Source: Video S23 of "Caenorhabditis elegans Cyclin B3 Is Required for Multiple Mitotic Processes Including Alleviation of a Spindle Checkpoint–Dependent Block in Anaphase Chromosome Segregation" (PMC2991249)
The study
The authors deplete the cyclin CYB-3 and other proteins by feeding worms double-stranded RNA, then film or stain one-cell embryos to ask how each protein contributes to the first mitotic division, including the behaviour of the motor protein dynein.

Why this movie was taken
It is one of the comparison conditions for the dynein imaging. The one-cell embryo comes from a hermaphrodite of strain OD203 treated with smc-4(RNAi). SMC-4 is a subunit of condensin, and its depletion serves as a control for impaired mitotic chromosome condensation. Green is GFP::DHC-1 (dynein heavy chain); red is mCherry::histone H2B (chromosomes). Single panel, both channels overlaid; a companion movie, Video S22, is listed for GFP::DHC-1. Spinning disk confocal, 60x lens; the general methods give 30 s between images and 1 µm Z-sections. Playback is 2.5 frames/s. No clock or scale bar is printed in the frames shown; embryo orientation is not stated.

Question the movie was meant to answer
Where is dynein, relative to the chromosomes, over the course of the first division when SMC-4 is depleted?

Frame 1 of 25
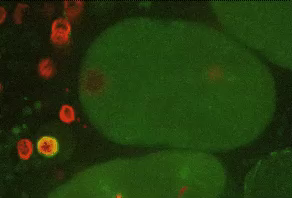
The one-cell *C. elegans* embryo is preparing to unite its two parental genomes before its first mitosis. Normally the sperm brings in the centrioles that build the centrosomes, and dynein, a minus-end-directed microtubule motor, helps bring the oocyte and sperm pronuclei together, position the centrosomes and then pull on the spindle from the cortex. Dynein also gathers at kinetochores in early mitosis, before stable microtubule attachment. Condensin, which contains SMC-4, compacts and stiffens the chromosomes. Depleting it here asks whether poor condensation by itself changes where dynein sits relative to chromosomes, a control for interpreting CYB-3 loss.

The central embryo is still before pronuclear meeting: two weak, diffuse mCherry::H2B patches lie about 60% of embryo length apart, one against an end of the cell and the other well inside the opposite half. The end-on pronucleus excludes GFP::DHC-1, so its envelope is probably intact. In wild type the sperm pronucleus stays close to the posterior cortex at this stage, so the end-on one is probably paternal and its end posterior, although no centrosome or polar body yet settles this. The inner one, probably maternal, looks smaller and does not exclude dynein visibly, so it is probably mostly out of focus. Elsewhere dynein is dispersed through the cytoplasm, with no clear chromosomal enrichment. The intensely H2B-labelled nuclei outside the embryo are probably maternal somatic cells, and neighbouring embryos are at other stages.

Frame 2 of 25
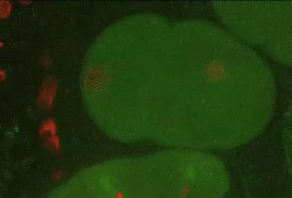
The embryo's actomyosin cortex is now pinching it near mid-length: a notch has formed on one flank, with a shallower indentation opposite. With the pronuclei still far apart and no spindle present, this is almost certainly the pseudocleavage furrow. In *C. elegans* zygotes this transient, incomplete constriction forms where contractile anterior cortex meets the relaxing posterior cortex as polarity is established. Its appearance suggests that SMC-4 depletion leaves this early cortical programme running.

Neither pronucleus has travelled appreciably, so dynein-assisted migration has not visibly begun. The inner pronucleus shows somewhat stronger mCherry::H2B, either because it is importing histone or because more of it is in focus. GFP::DHC-1 remains diffuse in the cytoplasm without chromosomal enrichment and marks no centrosome, so only position supports calling the end-on pronucleus paternal. The displaced nuclei outside the embryo probably reflect maternal tissue moving through the focal plane.

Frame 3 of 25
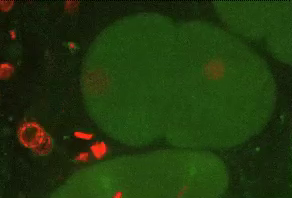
The cortex is still contracting, and the pseudocleavage furrow now bites from both flanks. What was a broad, shallow indentation on one side has become a sharp notch nearly facing the other, after shifting away from the end-on pronucleus. In wild-type zygotes, the boundary between contractile anterior and relaxed posterior cortex moves away from the sperm-marked pole. This shift, with the end-on pronucleus hugging the cortex, supports calling the end-on one paternal, though no centrosome confirms it.

Both pronuclei look slightly larger, and the inner one is more evenly filled with mCherry::H2B. They are probably still importing histone and swelling, although a focus change could contribute. Neither has made a clear migration step. GFP::DHC-1 stays diffuse in this cell, whereas the embryo below shows local dynein haze, probably at spindle poles, near compact chromatin. The absence of enrichment here therefore fits the earlier cell-cycle stage.

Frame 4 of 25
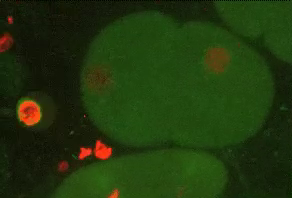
The pronuclei are still in their growth phase, importing nuclear proteins and expanding before they meet. The inner one now has a clearly wider, more evenly filled mCherry::H2B disc. Some of that jump could come from its midplane entering focus, but it continues the earlier trend. Its H2B remains diffuse rather than resolving into threads, so this interval does not yet test how chromosomes condense without SMC-4.

The pseudocleavage furrow has become lopsided: one flank keeps its sharp notch while the opposite one has opened into a shallow dent. Cortical tension there has probably begun to relax, as expected of a transient furrow, though a change of focal plane could mimic this.

The inner pronucleus shifted slightly toward the nearby lateral cortex, not toward its partner, so directed migration is still not evident. GFP::DHC-1 remains cytoplasmic, with no convincing enrichment at either pronucleus or at a centrosome.

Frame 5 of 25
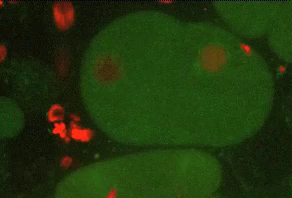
The pronuclei have begun to converge. The end-on pronucleus has left its pole and moved inward by about 6% of embryo length, and its partner has shifted slightly back toward it. In wild-type zygotes, dynein on the nuclear envelope carries the oocyte pronucleus along centrosomal microtubules toward the sperm pronucleus, so this may be the start of that migration; cytoplasmic flow could also contribute.

GFP::DHC-1 now forms a faint halo around the inner pronucleus, about a tenth brighter than the cytoplasm, with a stronger patch on the side facing its partner. This is probably dynein on the nuclear envelope, gathered where sperm-aster microtubules would reach it. A compact, H2B-bright body, probably a polar body, has also come into view at the cortex behind the inner pronucleus. Polar bodies usually mark the anterior, so the inner pronucleus is most likely maternal and the end-on one paternal. The inner one's stronger mCherry::H2B agrees: an H2B reporter of this kind stains female chromatin more strongly than male (PMC4521082).

The sharp notch has softened and the opposite flank is nearly smooth, supporting real relaxation of pseudocleavage. Both nuclei still hold diffuse mCherry::H2B, without resolved chromosomes, so the effect of SMC-4 loss on condensation remains untested.

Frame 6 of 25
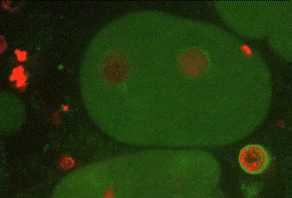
The pronuclei are now converging quickly, closing about a quarter of their gap in one interval, and the inner one makes the longer run. In wild-type zygotes the oocyte pronucleus makes this fast run, carried by dynein toward the sperm centrosomes, so the movement supports a maternal inner and a paternal end-on pronucleus. GFP::DHC-1 now outlines the inner pronucleus as a thin, patchy rim, strongest on its trailing side, which fits motor on the nuclear envelope. A faint dynein focus has also appeared beside the end-on pronucleus, probably a centrosome brought in by the sperm. The compact H2B-bright body at the cortex behind the inner one, probably a polar body, remains in view.

The pseudocleavage notch is gone, so cortical relaxation is essentially complete. Slight H2B speckling in the inner pronucleus could be early condensation, but is close to noise. So far, SMC-4 depletion has not prevented dynein recruitment or migration.

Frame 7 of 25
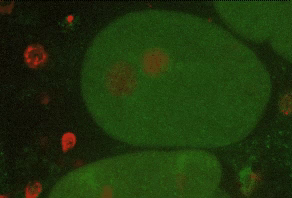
The maternal pronucleus is in its fast run, and the two parental genomes are now almost in contact. It crossed roughly a fifth of the embryo's length in one interval, about three times as far as its partner, halving the distance between their centres. Such a long step toward the pole-side pronucleus is what dynein on the nuclear envelope, walking along sperm-centrosome microtubules, would produce, so the parental assignment is strengthened. The paternal pronucleus also edges inward, and the pair is meeting in the presumptive posterior half, as in wild type.

GFP::DHC-1 is now only a vague haze around and behind the maternal pronucleus, and the probable centrosome focus is not visible. The polar body has also left view, so a change of plane could explain both; this is not evidence that dynein has detached.

mCherry::H2B stays smooth in both nuclei, varying little beyond noise. In the study's control movie of the same strain, the maternal chromatin has already broken into coarse threads during its approach, so this smoothness is a first sign of delayed or failed prophase condensation. SMC-4 depletion clearly permits rapid pronuclear migration.

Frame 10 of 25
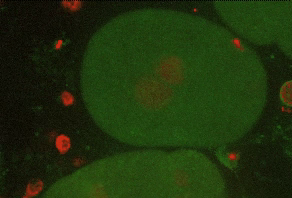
The two pronuclei have met and are now travelling as one unit toward the cell centre. Contact came first, in the presumptive posterior third. The fast maternal run then ended, and the pair moved inward together at roughly 6-7% of embryo length per frame. In wild-type zygotes this centration is dynein-dependent, with motors probably pulling on the long microtubules of the paired asters.

The pair is also turning: the line joining the nuclei has swung from near the long axis to more than halfway toward transverse. This fits the normal rotation that brings the centrosomes onto the anterior-posterior axis, although no centrosomes are visible to confirm it.

GFP::DHC-1 briefly formed a crescent on the maternal pronucleus's anterior side at contact, supporting the earlier caution that dynein had not detached, then faded toward cytoplasmic levels; both nuclei still exclude it, so their envelopes are closed. mCherry::H2B stays nearly smooth in the paternal nucleus and only weakly speckled in the maternal one. In the control movie of the same strain, joined pronuclei at this stage already hold distinct condensed rods. SMC-4 depletion therefore permits joining and centration, while prophase condensation is visibly impaired.

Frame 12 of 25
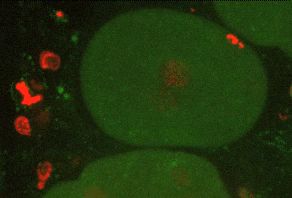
The joined pronuclei are finishing centration: their midpoint shifts about 3% of embryo length in the first step, then less, settling near mid-length. This slowing is what one would expect as opposing dynein pulls on the two asters come into balance, although neither aster is visible. The line joining the nuclei keeps turning and is now about 70° from the long axis, so rotation is nearly complete in this view.

The paternal pronucleus has been the dimmer one throughout, as male chromatin is with such an H2B reporter (PMC4521082), but in the second step it fades to half its brightness. GFP::DHC-1, which both nuclei had excluded, also rises toward the cytoplasmic level inside it, while the maternal nucleus still excludes the motor. The paternal envelope may be starting to leak, or the nucleus may be leaving the focal plane; the two cannot be separated here.

The maternal pronucleus now shows a slightly coarser mCherry::H2B speckle, but no separate chromosomes. In the control movie of the same strain, nuclei at this stage are filled with discrete rods, so the texture reflects a condensation failure and not merely weak signal. Dynein shows no enrichment on chromatin or envelope, as in the control before the envelopes open.

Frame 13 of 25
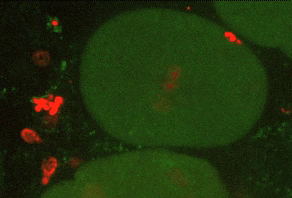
The chromatin in the maternal pronucleus is now compacting as the nuclear envelopes open. In one interval its broad, speckled mCherry::H2B disc has given way to two smaller, denser, irregular clumps lying along the line toward its partner, with little H2B haze left between or around them. GFP::DHC-1 gives the clearest sign of the opening: the motor was shut out of the nuclei, but now fills the paternal region to the cytoplasmic level and remains only slightly depleted over the maternal clumps. Loss of soluble nuclear H2B fits the same event. The paternal chromatin is a faint, diffuse patch, partly because male chromatin carries less of such an H2B reporter.

In other work, condensin-depleted embryos fail to condense chromosomes in prophase, and the chromatin then compacts partially during mitosis by a condensin-independent route (PMC4521082). Blurry clumps replacing a diffuse disc fit that pattern. In the control movie, discrete rods were already present before the envelopes opened.

The pair stays near mid-length, so centration is essentially over. Dynein shows no enrichment on the clumps, as expected just as kinetochores become exposed to microtubules. The large changes outside the embryo are probably maternal tissue moving.

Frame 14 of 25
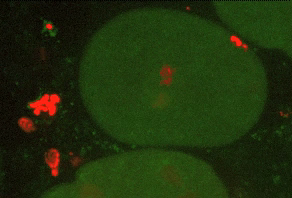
The chromatin in the maternal genome keeps compacting, still without resolving into separate rods. The two mCherry::H2B clumps persist, brighter and closer together, the larger one lumpy and nearly touching the smaller. Their persistence makes real compaction more likely than a chance slice in the last frame, although focus may add to the brightness. Amorphous masses instead of distinct chromosomes remain consistent with condensin loss.

The maternal clumps shift about 4% of embryo length toward the presumptive posterior, more than their partner moves, so the line joining the genomes turns closer to transverse. Astral microtubules are probably still adjusting the pair's position.

The paternal chromatin stays faint and diffuse, but GFP::DHC-1 now rises about 14% above the cytoplasm over and around it. Following the loss of nuclear exclusion, this is probably dynein's first recruitment to kinetochores or the forming spindle, though the resolution does not separate them. The maternal clumps are no longer depleted of dynein but not yet enriched, so the two genomes may differ by about a frame. No spindle is visible.

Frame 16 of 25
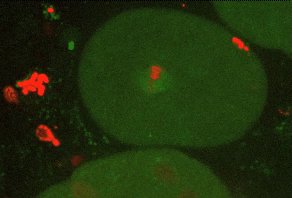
Dynein is now accumulating on and around the chromosomes, and the two genomes are coming together as a spindle begins to assemble after the nuclear envelopes have opened. GFP::DHC-1 rises abruptly in the first step and peaks in the second, reaching about 1.3 and then 1.5 times the cytoplasmic level directly over the chromatin. The merged view hides this, because strong mCherry::H2B masks the motor there and makes it seem only to flank the chromatin; the GFP-only companion of this embryo shows one rounded patch centred on it. Both genomes are now covered, so the paternal haze in the last note was genuine early recruitment. The patch extends beyond the chromatin, so dynein is probably on kinetochores and nearby spindle microtubules together. No separate pole or kinetochore foci can be distinguished.

The gap between the genomes closes by roughly half, and both end up along a line nearly transverse to the long axis. The maternal chromatin merges into one brighter, lumpy mass and shifts about 6% of embryo length toward the presumptive posterior; the paternal chromatin turns from diffuse to granular. Neither forms clear rods, which fits condensin loss, though focus still matters. SMC-4 depletion therefore does not prevent dynein gathering at mitotic chromatin.

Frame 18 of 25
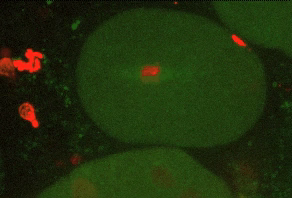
The embryo has assembled a bipolar spindle, with dynein spread along it and still densest at the joined chromatin. GFP::DHC-1 first keeps its rounded patch over the chromosomes, then stretches into one narrow band along the long axis, nearly 40% of embryo length, at about 1.3 times the cytoplasmic level over the chromatin and tapering toward each end. The band is continuous; H2B signal masks its middle in the merged view and makes it look like two wedges. This probably reports dynein on spindle microtubules together with kinetochore dynein; discrete poles are still unresolved. The axial alignment supports the earlier inference that the unseen centrosomes had rotated.

The parental chromatin now forms one compact block, shorter across the embryo and, in the last step, wider along the spindle. A normal metaphase plate is thin along that axis, as in the study's control movies, so poorly compacted chromosomes may be congressing loosely or stretching under microtubule pull, as condensin loss would predict. Early anaphase could look similar, but no separated masses are visible. The dim half of the block is probably the less strongly labelled paternal chromatin, which would mean the parental genomes lie side by side and have hardly mixed.

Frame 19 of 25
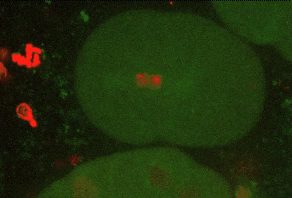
The sister chromatids have begun to separate: the spindle has entered anaphase. The single chromatin block now shows two mCherry::H2B-dense masses along the spindle axis, their centres about 8% of embryo length apart, so the widening in the last note was probably stretching or the very start of this step. Dimmer H2B fills the gap between them. Such bridging is what condensin loss predicts, because poorly compacted, entangled sisters trail behind their kinetochores, but early anaphase at this resolution could also look joined.

GFP::DHC-1 beside the chromatin has faded, leaving faint, broad haze farther out on both sides, more obvious anteriorly. Dynein is probably now mainly around the poles and asters, although the polar body's disappearance indicates a focus change that could dim the spindle signal.

The chromatin lies about 12% of embryo length off-centre, toward the presumptive posterior, as expected from stronger posterior cortical pulling. A shallow indentation facing the lower neighbour may be the starting cytokinetic furrow; contact with that embryo could also contribute.

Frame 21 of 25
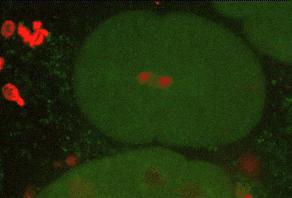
The embryo is still in anaphase, now beginning cytokinesis, but its sister chromatids are parting sluggishly. The two mCherry::H2B masses reach about 10% of embryo length apart in the first step, then gain little more. They become rounder and tighter, yet dimmer H2B still joins them. This persistence strengthens the reading of a true chromatin bridge: without condensin, sisters probably remain entangled and resist spindle pulling. In the study's clocked control movie, sisters were about 15% of embryo length apart one minute after they first separated. The slower second step fits a tether, although tilt could hide some separation.

GFP::DHC-1 resolves into two faint foci near the spindle poles, a compact posterior one and a broader anterior one, weaker in the second step but still present. They lie about 44% of embryo length apart, close to the control's pole spacing, so the spindle is elongating about normally while its chromosomes lag. Dynein over the masses and bridge is no higher than in the surrounding spindle.

The lower indentation sharpens and a matching notch appears opposite, confirming a cytokinetic furrow rather than mere contact; the lower one then partly opens as the upper one deepens. The furrow lies over the midzone, nearer the presumptive posterior end, so that daughter should be smaller, as in wild type. SMC-4 depletion evidently does not block furrow initiation.

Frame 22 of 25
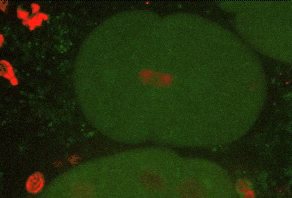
The sister chromatids have stalled in anaphase. Their mCherry::H2B masses stay about 10% of embryo length apart, and the whole figure drifts only slightly. The masses become dimmer and less compact, while H2B still joins them in a broad band nearly as wide as the masses. In the study's clocked control movie, the sister sets reach 17-19% of embryo length apart at a comparable stage, so the persistent bridge strengthens the case for entangled, poorly resolved chromatin holding the sisters back. The softening could be early decondensation as mitosis ends, or recoil of stretched chromatin, but a focus shift could also cause it.

GFP::DHC-1 keeps a faint round focus in the presumptive posterior half, nearly 20% of embryo length beyond the nearer mass, and a weaker, broader one toward the anterior. These are probably dynein at the centrosomes or asters. The gap from mass to pole is only a little wider than in control embryos, where it is about 14-18%, so the clearer defect is that the sisters fail to part. The chromatin and bridge show no dynein enrichment.

The furrow notch deepens slightly on the upper flank but not clearly on the lower one. Both notches remain in line with the bridge, so further ingression would run into unsegregated chromatin.

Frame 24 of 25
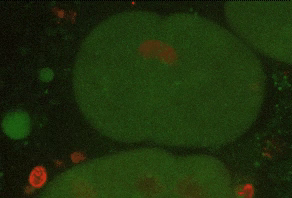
The embryo is leaving mitosis with its sister genomes still joined. The two mCherry::H2B masses swell, dim and smooth, and the connecting band fills in until they form one continuous two-lobed body. This probably reflects chromatin decondensing as nuclei reform, favouring early decondensation over the focus-shift explanation for the softening noted last time. The lobes stay no more than about 10% of embryo length apart, so segregation has effectively failed in this view, as expected if sisters remain entangled without condensin.

The whole body also moves sideways, about 6-7% of embryo length per frame, toward the flank with the deeper furrow notch, roughly halving its distance from that notch, and tilts further. The faint posterior GFP::DHC-1 focus, probably the pole, does not follow, so the chromatin has left the former spindle line. Loss of spindle attachment, cytoplasmic flow or pull from the ingressing furrow could drive this. The furrow itself hardly advances, perhaps obstructed by chromatin, though deeper ingression could lie out of plane.

Elsewhere dynein is nearly uniform apart from a vaguer anterior haze. It shows no enrichment on the chromatin and ends slightly below the cytoplasmic level there.

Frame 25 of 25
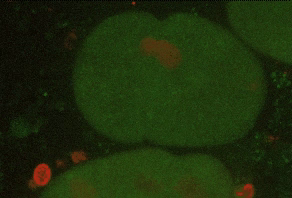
The embryo is pressing on with cytokinesis although its sister genomes remain joined. The actomyosin furrow deepens and sharpens on the flank nearest the chromatin, by about 2% of embryo width, and a small, crisp notch forms opposite. This renewed ingression weakens my suggestion that chromatin was obstructing the furrow; the two have not yet met. The waist of the mCherry::H2B body lies beneath the deeper notch, between the two, so a completed furrow would close on unsegregated chromatin.

The body stays continuous but expands and tilts further, its anterior lobe becoming the larger. The lobe centres stay about 10% of embryo length apart, so there is still no real segregation. The smooth, dilute H2B fits nuclei reforming around decondensing, bridged chromatin. GFP::DHC-1 agrees: the motor is now about 9% below the cytoplasmic level over the body, as if a reforming envelope were beginning to shut it out.

Across this movie, SMC-4 depletion left dynein's gathering on mitotic chromatin and its later dispersal to the poles visible, while sister separation failed; kinetochore dynein itself was never resolved.

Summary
In the *C. elegans* zygote, dynein helps unite the parental genomes and position the spindle, while condensin makes chromosomes that can be separated. Times assume 30 s per frame. From 0 to 2 min, the cortex made and relaxed a pseudocleavage furrow while the pronuclei grew. The pronuclei converged from about 2 min, the maternal one running fastest at about 2.5-3 min, and met in the presumptive posterior third at about 3.5 min. The pair then centred and rotated with chromatin that stayed almost smooth, whereas control pronuclei at this stage held distinct rods. At about 6 min the nuclear envelopes opened and the chromatin compacted into lumpy masses. Dynein gathered on it by 7 min and peaked at about 7.5 min; a spindle lay along the long axis by 8.5 min. Anaphase began at about 9 min, but mCherry::H2B bridged the sisters, which stalled about 10% of embryo length apart. By 11.5 min the chromatin was a swollen, two-lobed body off the spindle line, probably decondensing. The cytokinetic furrow deepened again at 12 min, still incomplete. With condensin lost, the cell cycle and cortex evidently proceeded, while segregation failed.

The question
The movie largely answers this, once read with its GFP-only companion, because strong H2B masks dynein over the chromatin in the merged view. GFP::DHC-1 was excluded from the nuclei before mitosis, with a patchy rim on the maternal pronucleus in frames 5-6. Exclusion was largely lost in frame 13, and modest enrichment began over the paternal chromatin in frame 14. In frames 15-17 dynein lay directly over the chromatin, peaking at about 1.5 times the cytoplasm, and in frame 18 it formed one band along the spindle, about 1.3 times over the chromatin. From frame 19 it fell there and resolved toward both poles; the posterior focus was still visible in frame 24. By frame 25 the joined chromatin was slightly depleted of dynein. In the control embryo the sequence after envelope opening was similar: faint enrichment one frame later, strong signal the next two (about 1.3-1.4 times over the chromatin), then anaphase at four frames, against five to six here. Poor condensation therefore did not visibly prevent or delay dynein's arrival, or stop its departure. Kinetochore and spindle dynein could not be separated, focus varied, and this compares single embryos.

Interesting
First, the sisters stalled although the spindle elongated: the dynein foci lay about 44% of embryo length apart, close to the control's pole spacing, while the sisters stayed about 10% apart against 17-19% in control. Entangled chromatin probably resists the spindle. I am confident of the stall; cutting the bridge by laser should release the masses.

Second, control dynein formed two lobes flanking a thin metaphase plate, with a dip on the plate itself, but here it formed one patch centred on the chromatin. Unstructured chromatin may let kinetochores and dynein spread through the mass, or the optical section may simply differ. Confidence is moderate; a kinetochore marker imaged with dynein in several embryos would decide.

Third, the joined chromatin moved sideways toward the deeper furrow notch during frames 22-24 while the posterior pole focus did not follow. The chromatin may have lost its hold on the spindle and drifted with cytoplasmic flow, or the furrow may have drawn it. I am confident of the movement, not its cause; imaging microtubules and myosin would separate these, and longer filming would show whether the furrow cuts the chromatin or regresses.

